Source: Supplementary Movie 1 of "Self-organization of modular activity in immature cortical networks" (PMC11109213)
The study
The authors combine widefield calcium imaging with optogenetic stimulation in the visual cortex of anaesthetised juvenile ferrets (postnatal days 23-29, before eye opening) to ask how the spatial layout of early cortical activity is generated.

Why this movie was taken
It shows the response to spatially uniform, full-field light stimulation. Layer 2/3 was injected with two viruses, giving the calcium sensor GCaMP6s (brighter when calcium, and so neural activity, rises) and the red-shifted excitatory opsin ChrimsonR. Stimulation was by 590 nm laser, 1 s per stimulus with 5 s between stimuli, without visual stimulation and with the eyes shielded. Large lower panel: grayscale calcium image of the cortical surface through a cranial window. Upper panel: ΔF/F trace against time (0-35 s), presumably the field average, with a vertical line apparently marking the current time; pink bands presumably mark the six stimuli. Imaging was at 15 Hz. The white scale bar has no stated length.

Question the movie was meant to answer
What does cortical activity look like, in space and time, when the whole field is stimulated uniformly, and how does it compare from one stimulus to the next?

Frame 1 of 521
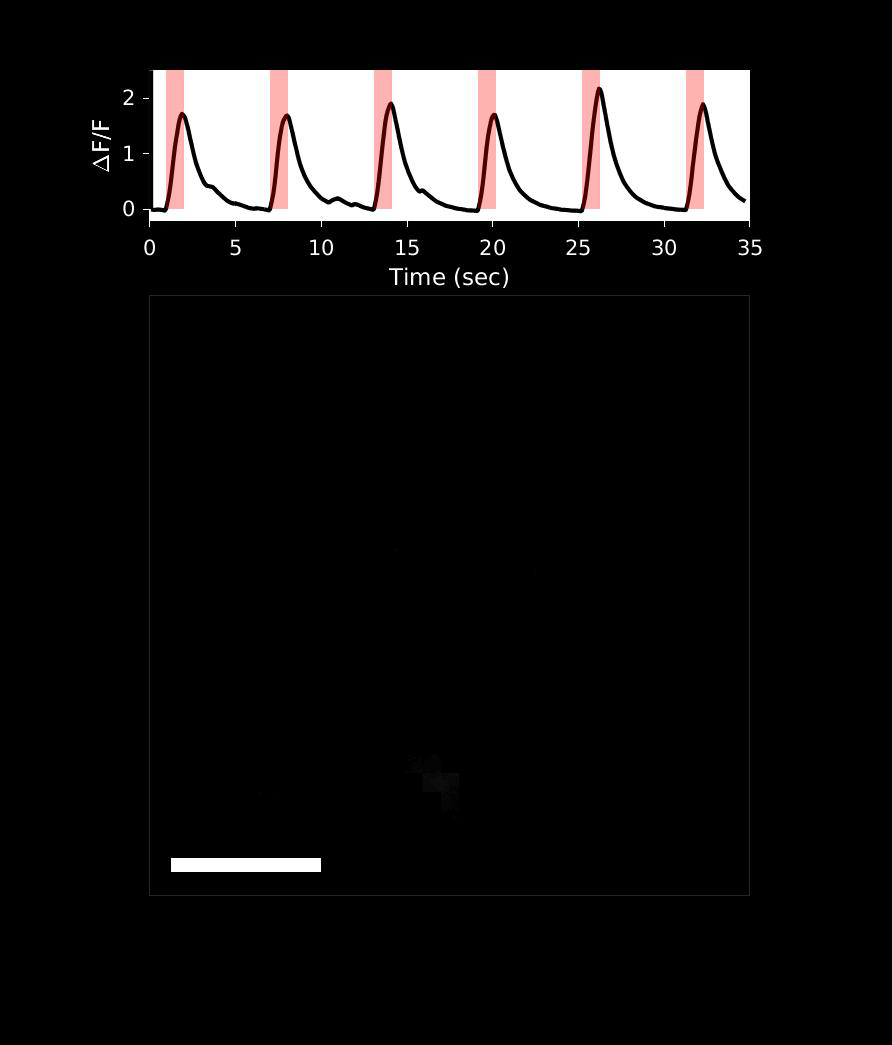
The layer 2/3 network of young ferret visual cortex is nearly silent here, about a second before the first light pulse: the trace sits at zero ΔF/F and the cortical surface is almost uniformly dark. One faint patch may be slight local activity, but it is too weak and too compression-blocked to interpret.

Before eye opening, this cortex is known to produce spontaneous, modular activity: co-active patches of neurons spaced across the surface. Neurons here excite neighbours and recruit inhibition through recurrent connections. A leading idea is that local excitation with broader effective suppression lets the network form patches by itself, without patterned input from eye or thalamus.

The experiment tests this directly. Light opens ChrimsonR, a cation channel, depolarising the neurons that express it; spiking then admits calcium, which GCaMP6s reports. A merely relaying cortex should brighten evenly, apart from uneven expression, whereas a self-organising one should break uniform drive into patches.

The full trace, already drawn, shows the average rising during each of the six pulses to about 1.7-2.2 and falling over several seconds, partly because GCaMP6s and calcium clearance are slow. Small late bumps after some pulses are probably spontaneous events. The average cannot reveal where activity occurs.

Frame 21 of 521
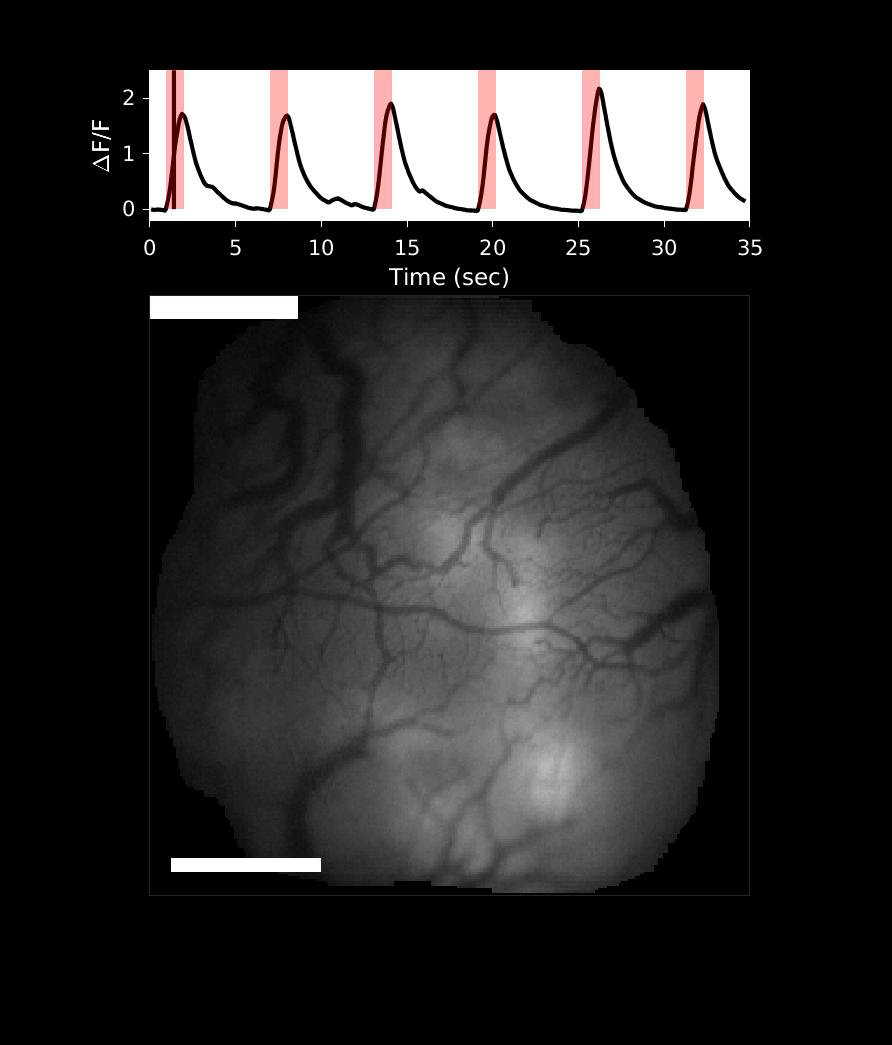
The layer 2/3 network has gone from silence to strong, uneven activity within about half a second of the first pulse. Calcium rose across almost the whole window, bringing average ΔF/F to roughly 0.9. This ramp over several frames fits ChrimsonR-driven spiking reported by slow GCaMP6s; laser leak should appear as an instant step.

One compact patch at the lower margin led. Within the first 0.15 s it was roughly three to four times brighter than the mean, with a faint trace there just before the light, so a small spontaneous event may have coincided with onset. Over the next 0.2 s the lower domain's peak moved inward by about a quarter of a scale bar, as its main body caught up. Elsewhere activity strengthened mostly in place: a band near the central vessels joined the lower domain over a weaker general rise, with no front sweeping the window.

Recurrent excitation is probably amplifying small local advantages while inhibition holds back the surroundings. Uneven opsin or sensor expression could also produce fixed hot spots, and may explain the weaker response on one flank, so later pulses matter. Vessels look dark because they lack sensor and absorb light.

The first frame's faint patch vanished too quickly for GCaMP6s decay, so it was probably an artefact.

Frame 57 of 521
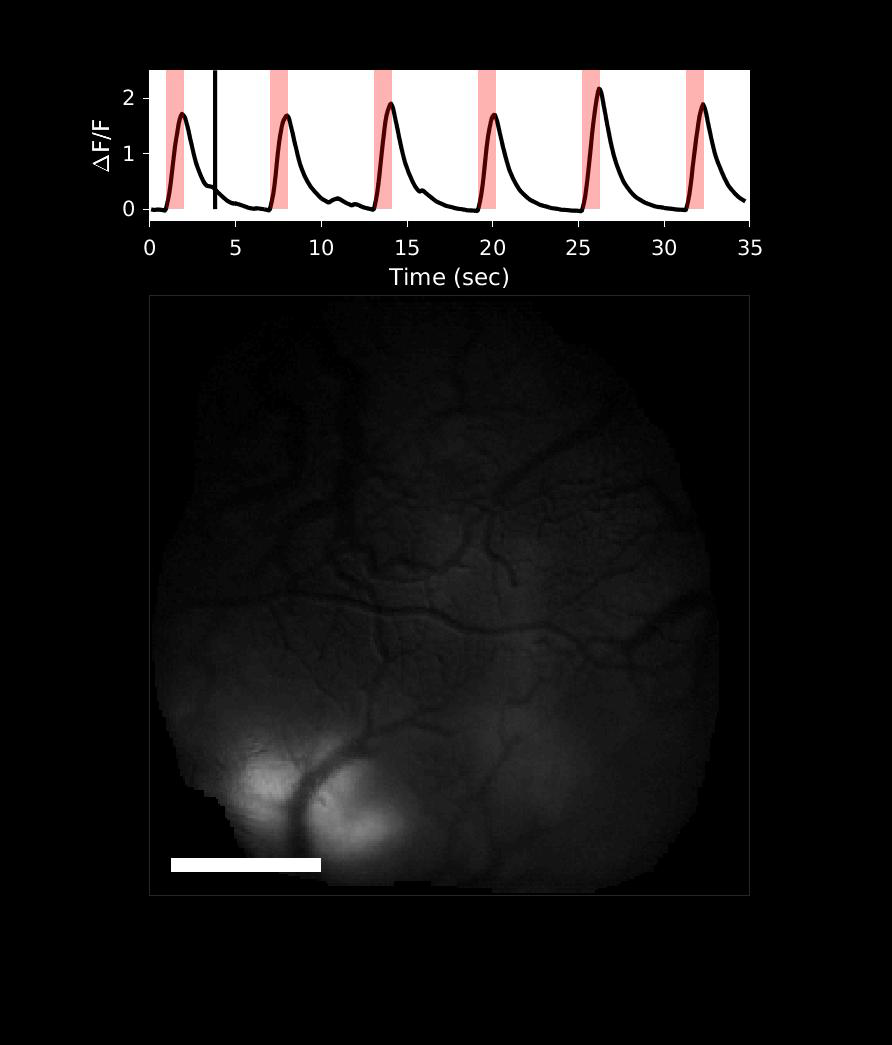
The driven response has collapsed, and a separate patch of neurons has fired on its own with the light off. Calcium peaked near the end of the pulse (mean about 1.7), with the lower and central domains strengthening mostly in place. A weaker patch joined on the less responsive flank, reaching half its height nearly 0.2 s after the field average, so that flank does express sensor and can respond. Neurons near the large vessel on the opposite side brightened last, around light-off. The pattern then faded where it stood, every domain losing a similar fraction per second, to about 0.4 by 3 to 3.5 s. ChrimsonR closes in tens of milliseconds or less [PMC5931537], so this tail mostly reflects calcium clearance and GCaMP6s kinetics.

About 1.2 s after light-off, neurons near the window's lower edge, on both sides of a large vessel, became active and kept brightening for about half a second while the rest of the cortex darkened. This accounts for the trace's shoulder. The region was not a hot spot during the pulse, so this is new spiking, not slow decay. It is probably a spontaneous event sustained by local recurrent excitation; post-stimulus rebound is possible. The vessel may simply shadow one continuous domain.

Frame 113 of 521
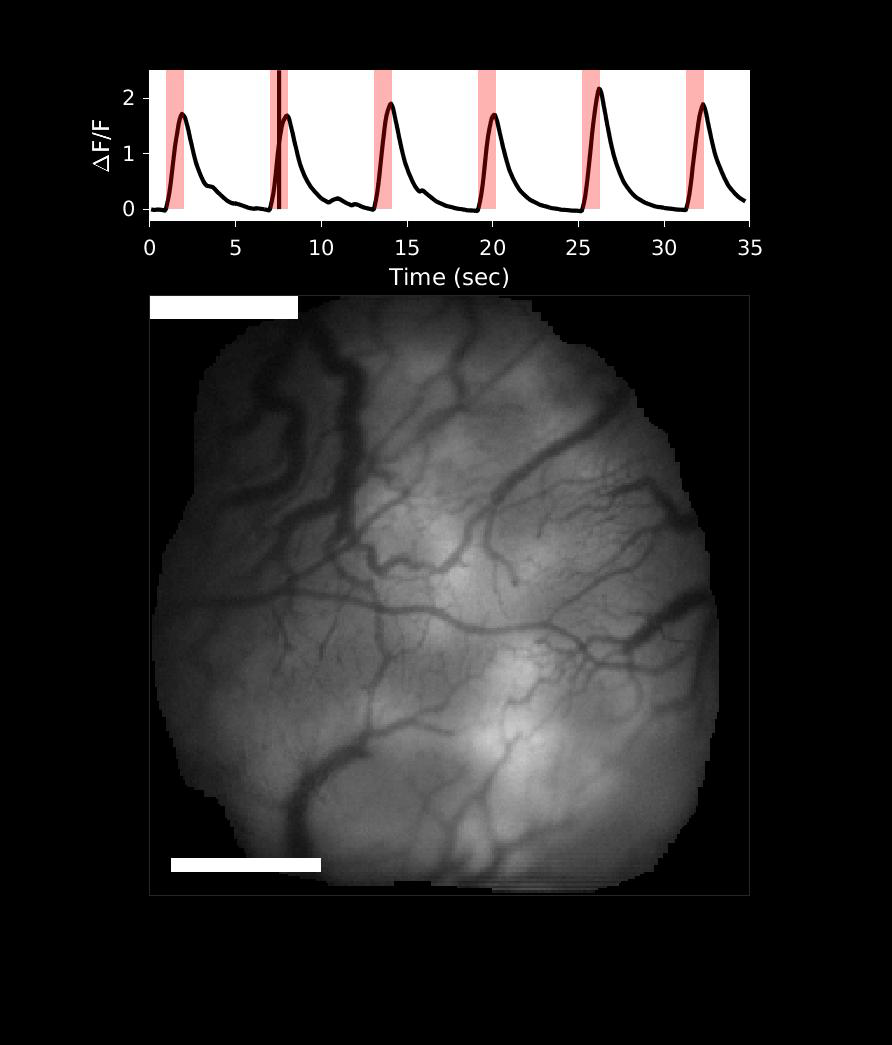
The network has fallen silent and been driven again, about half a second into the second pulse, with neurons across nearly the whole window refilling with calcium to a mean of roughly 1.1. Activity is again strongest near the central vessels and in a separate domain farther down, with the same flank weaker. This broad recurrence points to a fixed bias, either in recurrent connectivity or in opsin and sensor expression; repetition alone cannot separate them.

Before that, the lower-edge event faded in place, and about 2.9 s after light-off a smaller patch became active lower in the window, then decayed over 1 to 2 s. Its late appearance against a darkening background marks new, probably spontaneous, spiking. It lies at the margin of the driven lower domain, at the same place as the patch that led the first response, so one local circuit can fire in the dark and also respond first to light. It does not lead this time, so that lead depends on the network's state, or on an event that happened to coincide with the first pulse.

The earlier lower-edge site is only moderately active now. Neurons there can therefore fire strongly without being favoured by uniform drive, so maximum sensor signal alone does not dictate the pattern. The near-zero baseline before light-on argues against carry-over of calcium: the faint residue left at the dark-event sites did not become the driven hot spots.

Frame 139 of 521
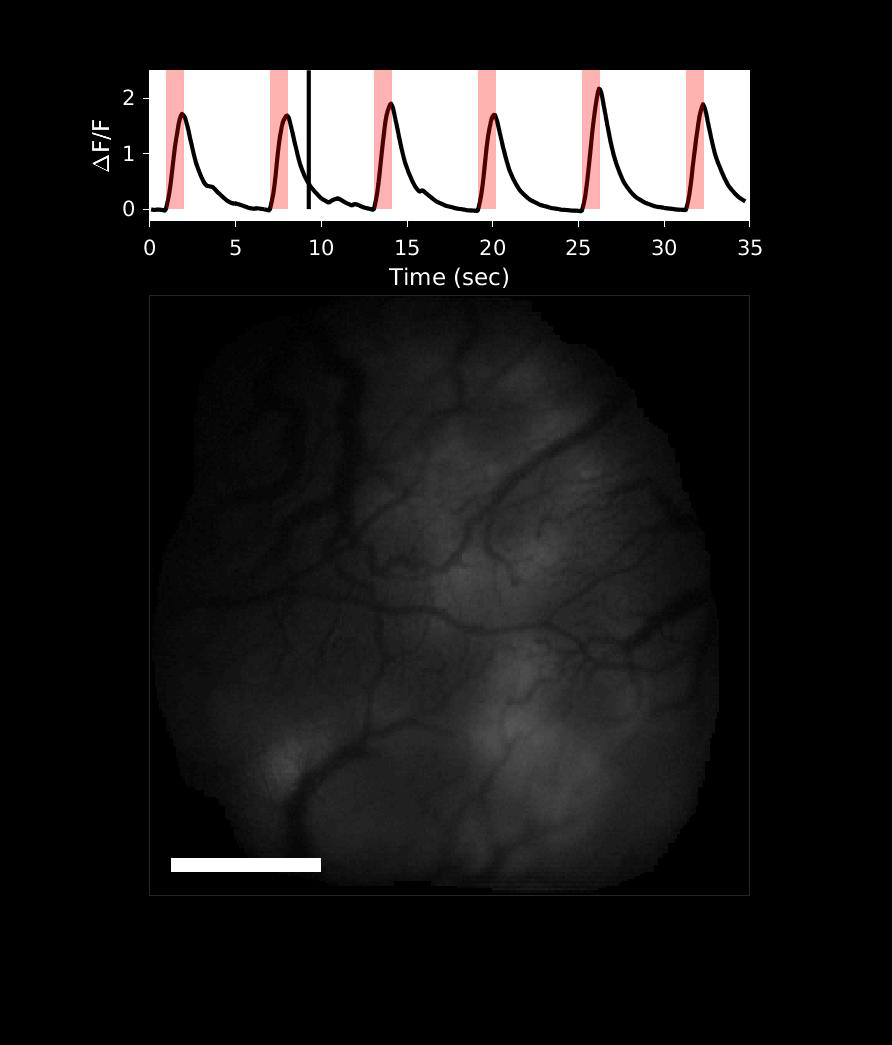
The second driven response has peaked and decayed, with the domains on slightly different timetables. Neurons in the core of the lower domain reached the top of the display range about 0.25 s before light-off, so their exact peak is hidden. The surrounding lower domain and the lagging flank had levelled off by the last 0.1 s of light. Neurons by the central vessels and in a patch above them rose again in those last frames and for about another 0.1 s, the upper patch gaining roughly a quarter. Fixed expression can scale a response but does not readily explain a late surge in one region under constant light. Lateral excitation probably engaged that region after the lower domain had saturated or been curbed by inhibition or spike adaptation.

After light-off the pattern faded mostly in place, the mean falling from about 1.7 to 0.5 in 1.3 s, consistent with calcium clearance and sensor kinetics.

A compact patch of neurons has just become active beside the large lower vessel, outside the driven hot spots. It brightens while the rest darkens, so it is new spiking, probably spontaneous. It overlaps one side of the first post-pulse site, and its similar delay, about 1.1 s, keeps post-stimulus rebound plausible.

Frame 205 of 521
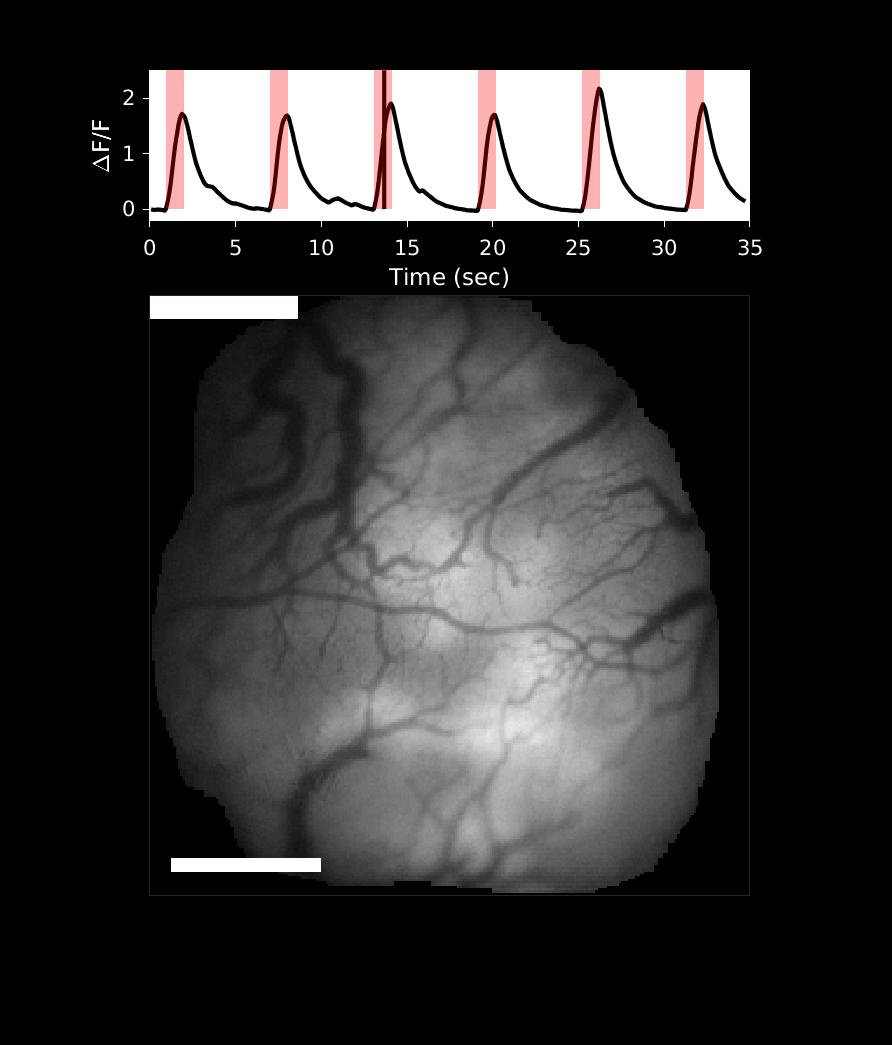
Between pulses the undriven network produced its own modular pattern. The patch beside the lower vessel dimmed, then about 2.3 s after light-off neurons there fired again, together with two separate patches on the same flank. They were spaced roughly a scale bar apart, with quiet cortex between. The lower-vessel activity then extended along the vessel toward the centre over about 0.4 s, probably through local recurrent excitation. As these patches faded, others appeared near the opposite, upper edge about 3.8 s after light-off, giving the trace's second small bump. These varied delays and sites favour spontaneous events over a stereotyped rebound. In ferrets of this age, most spontaneous events likewise shift between modules as they unfold [PMC12160389].

After near-silence, the third pulse has refilled almost the whole window with calcium within about 0.6 s, to a mean near 1.3. The central and lower domains lead again, so uniform drive keeps a broad bias despite different preceding activity. The flank lags although its neurons just fired visibly; weaker opsin expression or a connectivity bias could explain that. A hot spot beside the vessel lies just beyond the inner end of the spontaneous patch, hinting at neighbouring or shared circuitry.

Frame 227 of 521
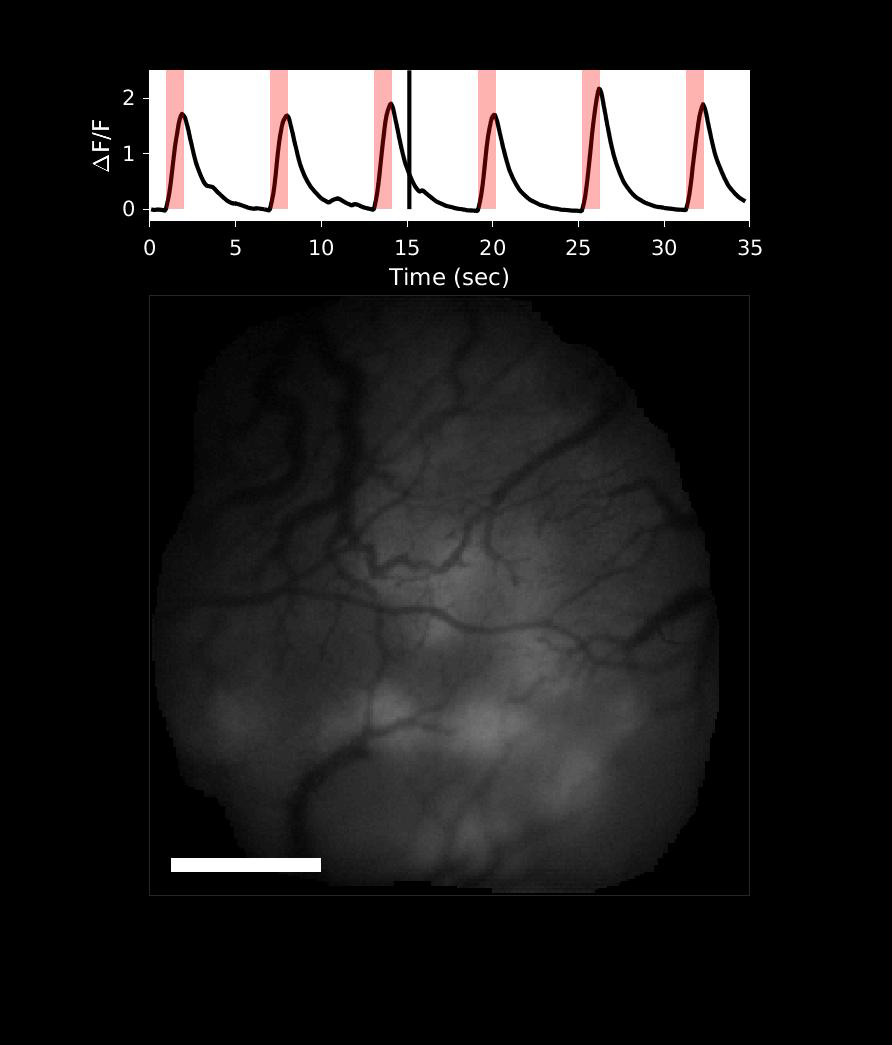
The third pulse has driven the layer 2/3 network to a mean of about 1.9, and the activity resolved into discrete domains as it built. By late in the pulse, neurons beside the lower vessel, in a small patch just below the central vessels, and in a patch on the lagging flank stood out from their surroundings. The flank was slowest, reaching half its height about 0.1 s after the field average, and another domain, toward the lower edge opposite that flank, became distinct from the main lower domain only near light-off. This staggered recruitment fits recurrent amplification with local suppression, although unequal opsin expression could also delay weaker sites.

In the second after light-off, the mean fell to about 0.65 and no new patch appeared. Calcium dropped at nearly the same fractional rate everywhere, each domain keeping about 40 per cent over 0.7 s, so the chain of patches still visible mostly marks where the load was largest. Firing therefore probably stopped almost together when the light ended. The patch beside the vessel sits next to the earlier spontaneous site, about a fifth of a scale bar beyond its end, so the two may belong to neighbouring circuits.

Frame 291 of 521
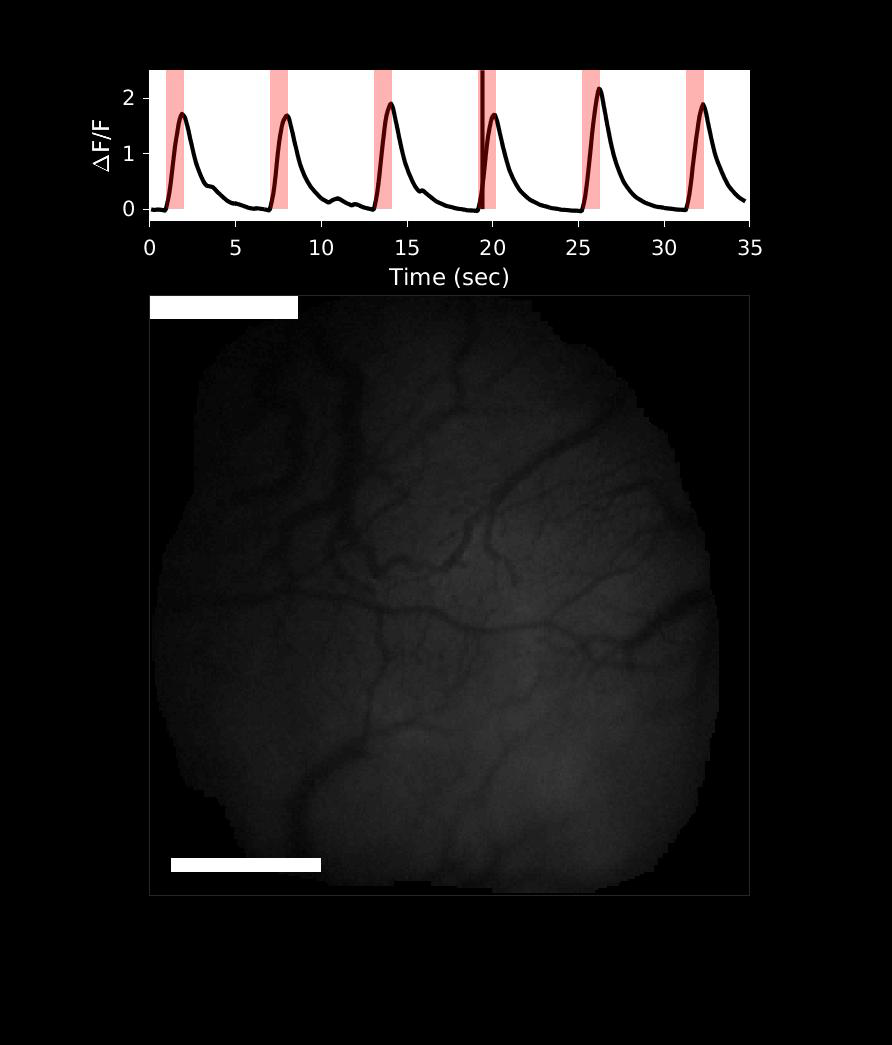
The layer 2/3 network fired another patchy event in the dark, fell silent, and is now about 0.3 s into its fourth driven response. By about 1.8 s after the third pulse, neurons at the lower domain's core had brightened while most of the cortex dimmed, giving the trace's small shoulder. A smaller patch toward the central vessels and one beside them stood out too, with near-quiet cortex between. This is new, probably recurrently sustained spiking, and it overlaps a driven hot spot, whereas the earlier dark events lay mostly outside the driven pattern; driven and spontaneous activity can share sites. Onset came roughly 1.5 s after light-off, later than the 1.1 to 1.2 s of the first events and elsewhere, which weakens a stereotyped rebound without excluding it.

These patches then faded in place to near-darkness. The new response (mean about 0.4) is broad and has soft edges, but neurons in the lower and central domains are already nearly twice as active as the average, and the layout largely matches the one that later sharpens. A spatial bias is therefore acting within the first 0.3 s, from fast recurrent amplification, uneven expression or both.

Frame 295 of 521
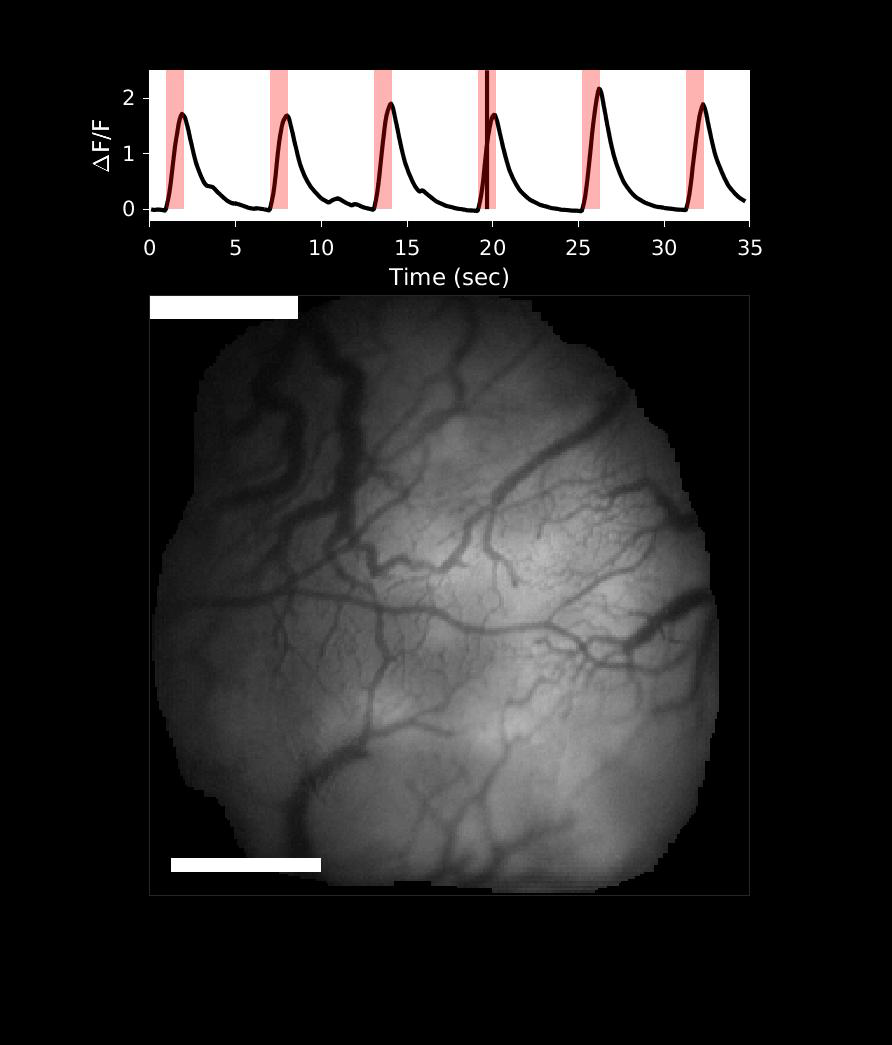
The fourth response is sharpening into domains as it grows: in about 0.27 s of continued ChrimsonR drive, mean ΔF/F climbed from roughly 0.4 to 1.1, and the gain was unequal across the layer 2/3 network. Neurons around the central vessels, in the lower domain, in a rounded patch near the large vessel opposite the lagging flank, and in the small patch beside the lower vessel pulled further ahead of the average, while a gap between domains fell from about 1.5 to 1.4 times it. The patches became clearer within about 0.15 s and then brightened in place, without a travelling front.

The cortex between them also kept filling with calcium, only more slowly, so any lateral inhibition is limiting its firing rather than silencing it, though slow GCaMP6s could hide a brief drop in spiking. Relative contrast grew by about a quarter while the layout stayed nearly the same. A fixed map of opsin or sensor expression would simply scale, so this growing contrast favours some active sharpening, although a nonlinear sensor or opsin response could also produce it.

The lower-vessel patch, also prominent in the third response, returns after different spontaneous activity, so the bias there is reproducible. The flank again lags.

